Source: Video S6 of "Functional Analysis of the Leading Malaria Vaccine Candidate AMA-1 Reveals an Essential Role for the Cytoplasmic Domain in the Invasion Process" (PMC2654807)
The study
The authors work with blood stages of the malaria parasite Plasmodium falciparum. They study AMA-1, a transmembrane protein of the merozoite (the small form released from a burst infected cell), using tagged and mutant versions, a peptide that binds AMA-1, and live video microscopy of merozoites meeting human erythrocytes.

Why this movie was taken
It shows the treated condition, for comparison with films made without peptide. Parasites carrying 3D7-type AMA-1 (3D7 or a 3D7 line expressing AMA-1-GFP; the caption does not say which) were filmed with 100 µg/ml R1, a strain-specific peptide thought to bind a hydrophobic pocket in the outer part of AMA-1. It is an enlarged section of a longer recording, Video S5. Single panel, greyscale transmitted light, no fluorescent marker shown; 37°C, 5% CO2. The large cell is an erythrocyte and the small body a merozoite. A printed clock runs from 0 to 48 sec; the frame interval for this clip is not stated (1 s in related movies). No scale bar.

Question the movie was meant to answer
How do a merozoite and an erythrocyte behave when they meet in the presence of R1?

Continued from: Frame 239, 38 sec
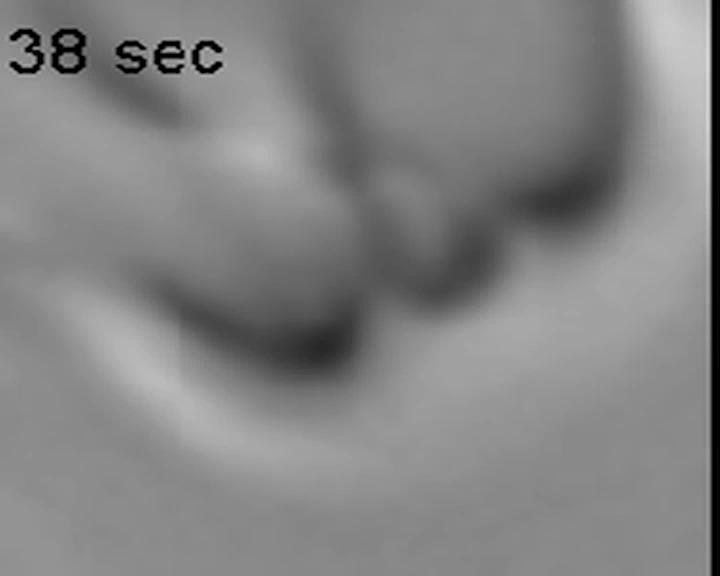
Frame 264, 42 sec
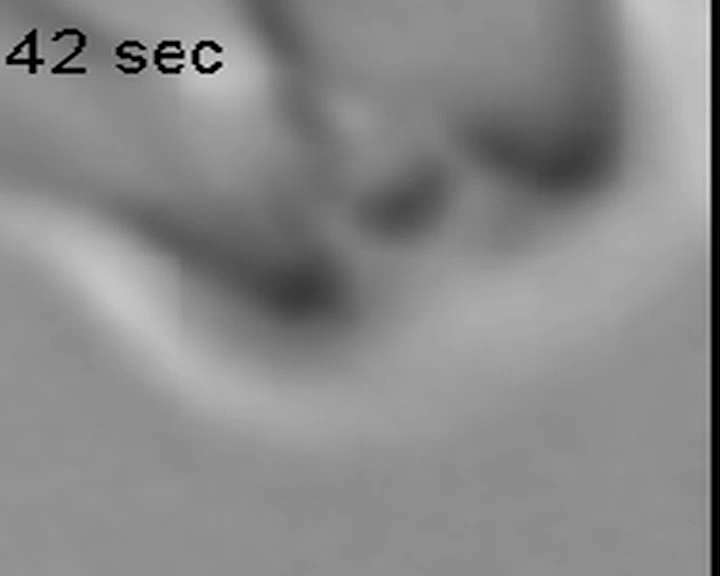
The merozoite sinks deeper into the host notch while its side contacts loosen, so it is moving inward without being wrapped more tightly. Through 40 sec it mostly sways with the erythrocyte, joined by grey bridges to the long crease and the far lobe. By 41 sec the crease side is fading, and within the next second pale gaps open on both flanks. Both lobes retreat too, but the merozoite retreats farther, so drift alone does not explain its position.

The merozoite probably stays tethered by its inner end, out of focus, and is carried by host recoil or a renewed motor pull; weakening adhesion is also possible. The long crease now fades short of it, which weakens my view that the folds are anchored at the parasite.

The merozoite's visible dense part is smaller, but tilt or defocus could hide its paler body, as at 37 sec. Its outer side still faces the medium through the open notch, with no constriction, so this deeper position in R1 is not evidence of entry.

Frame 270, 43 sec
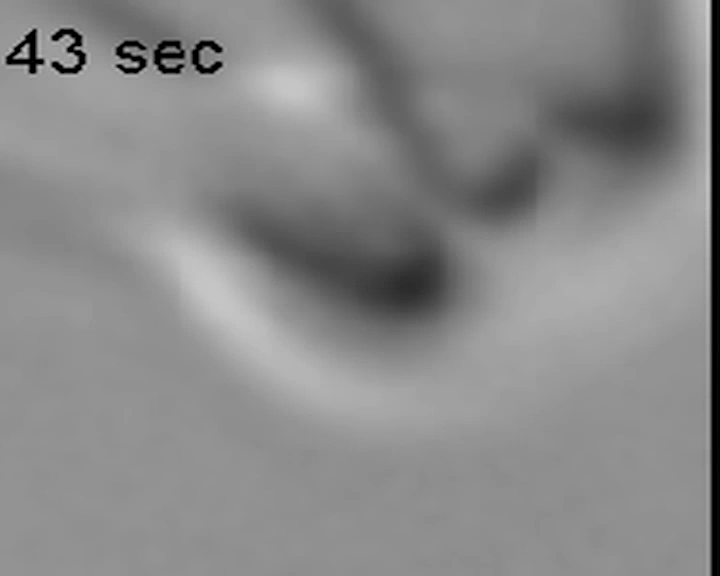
The merozoite regains a clear link to the erythrocyte's long crease, so it is probably still tethered at its inner side. Within this second the crease, which faded short of the parasite at 42 sec, becomes a continuous dark line curving into its dense outer crescent. That restores the case for a fold anchored at the merozoite, which I weakened too readily, although refocusing or overlap could also join the two.

The merozoite and the lobe bordering the crease shift sideways almost together, mostly as drift. The far lobe moves less sideways but retreats inward, leaving the parasite more exposed on that side, so its sinking has not continued. The near lobe also becomes narrower and finger-like as the rim behind it fades, probably as the elastic membrane skeleton buckles again or the cell tilts.

The merozoite's outer side remains exposed, with no constriction. In R1 it is held and carried by a changing host surface, still without visible entry.

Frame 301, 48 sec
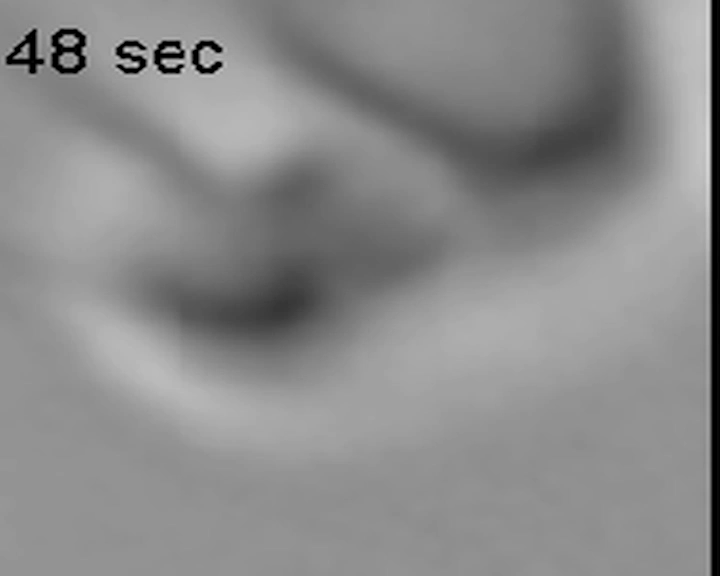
The erythrocyte holds its folded shape until about 47 sec, then opens abruptly around the merozoite by 48 sec. Between 43 and 47 sec the near lobe slides away more than the parasite does, loosening contact on that side. The parasite's dense end also comes back level with the tips of the two lobes, so its sinking at 42 sec was brief and reversed, not a first step of entry. By 48 sec the far lobe becomes a broad, smooth curve, as if its buckled membrane skeleton had recoiled, although the cell may also have tilted.

The merozoite's dense crescent is lost in that last second. A diffuse grey body bridging the separated lobes, met by a crease on its inner side, is probably the parasite tilted out of focus, still tethered; it could instead be stretched host membrane. The former crease now appears to continue into the far lobe's rim, so it may have been a host fold passing the merozoite, not one anchored to it.

Untreated entry takes about 10 sec on average (PMC4344246), and no constriction appears, so this one-second disappearance is not evidence of invasion. The clip ends in R1 with prolonged attachment and strong deformation but no visible entry. That fits other work in which R1 allows apical contact but no functional junction (PMC3380929), though one encounter cannot prove it.

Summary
A *P. falciparum* merozoite invades by attaching, turning its apex to the erythrocyte, forming a tight junction and driving itself through with its actomyosin motor. Other work shows that AMA-1's hydrophobic pocket binds RON2 at this junction, and that R1 occupies the pocket (PMC3380929). Here the merozoite lies at the host edge at 0 sec, then pivots, standing on a narrow contact around 6 and 14–15 sec, which is probably apical. At 16–20 sec the erythrocyte suddenly buckles around it, with the parasite carried inward at 16–17 sec. Parasite motor force acting through adhesins is a likely cause, though it is not shown directly. From 20 to 32 sec the parasite moves outward again as the host partly unfolds, and it stays at the mouth of a furrow. The lobes close on it again at 33–37 sec; it sinks briefly at 42 sec and is back level with them by 47 sec. By 48 sec the fold opens and the parasite becomes a diffuse body. No moving constriction or completed entry is seen.

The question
The movie answers partly. In R1, this merozoite keeps prolonged contact, changes orientation and is accompanied by strong erythrocyte deformation. Attachment and pivoting are supported at 0–15 sec, deformation most clearly at 16–20 sec, and continued exposure outside the host at 24, 38 and 47 sec. Apical reorientation is only probable, because the apical organelles are unresolved. The blurred frames at 37 and 48 sec cannot show entry, but the authors' longer recording (Video S5) runs ten more seconds and still shows a distinct merozoite in the notch at the host edge. In their untreated clip (Video S3), a merozoite passes from fully outside to inside in about 8 sec. Other work finds that R1 permits apical contact, rhoptry release and echinocytosis but not junction formation (PMC4344246). The movie fits that, but one encounter without a junction marker cannot show that R1 caused the failure.

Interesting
1. Strong deformation begins only at 16 sec, just after the narrow contact at 14–15 sec. In other work deformation usually comes before apical reorientation, and cytochalasin D treatment of the parasites largely removes strong deformation (PMC4344246). Apical engagement may have triggered it here, or the narrow contact was not yet a stable apical one. The order is clear, the cause uncertain. An apical marker filmed over many encounters would test this.

2. The erythrocyte folds, partly relaxes and folds again over about 32 sec, whereas untreated deformation comes in waves lasting from a fraction of a second to several seconds (PMC4344246). Without a junction, the parasite may keep pulling; passive recoil, cell tilting or the start of echinocytosis could also explain it. In Video S7, also with R1, erythrocytes stay creased for roughly 40 sec before spikes appear; none are seen here. I am moderately sure of the repeated shape changes, less of their cause. Three-dimensional imaging and adding a motor inhibitor after folding starts could separate these.

3. Long creases reach far beyond the contact (17, 24, 37 sec), suggesting that local force spreads through the spectrin-supported membrane. I am fairly sure of the wide deformation, but not that the parasite anchors every crease. A fluorescent membrane label, with erythrocytes of altered stiffness, could test this.

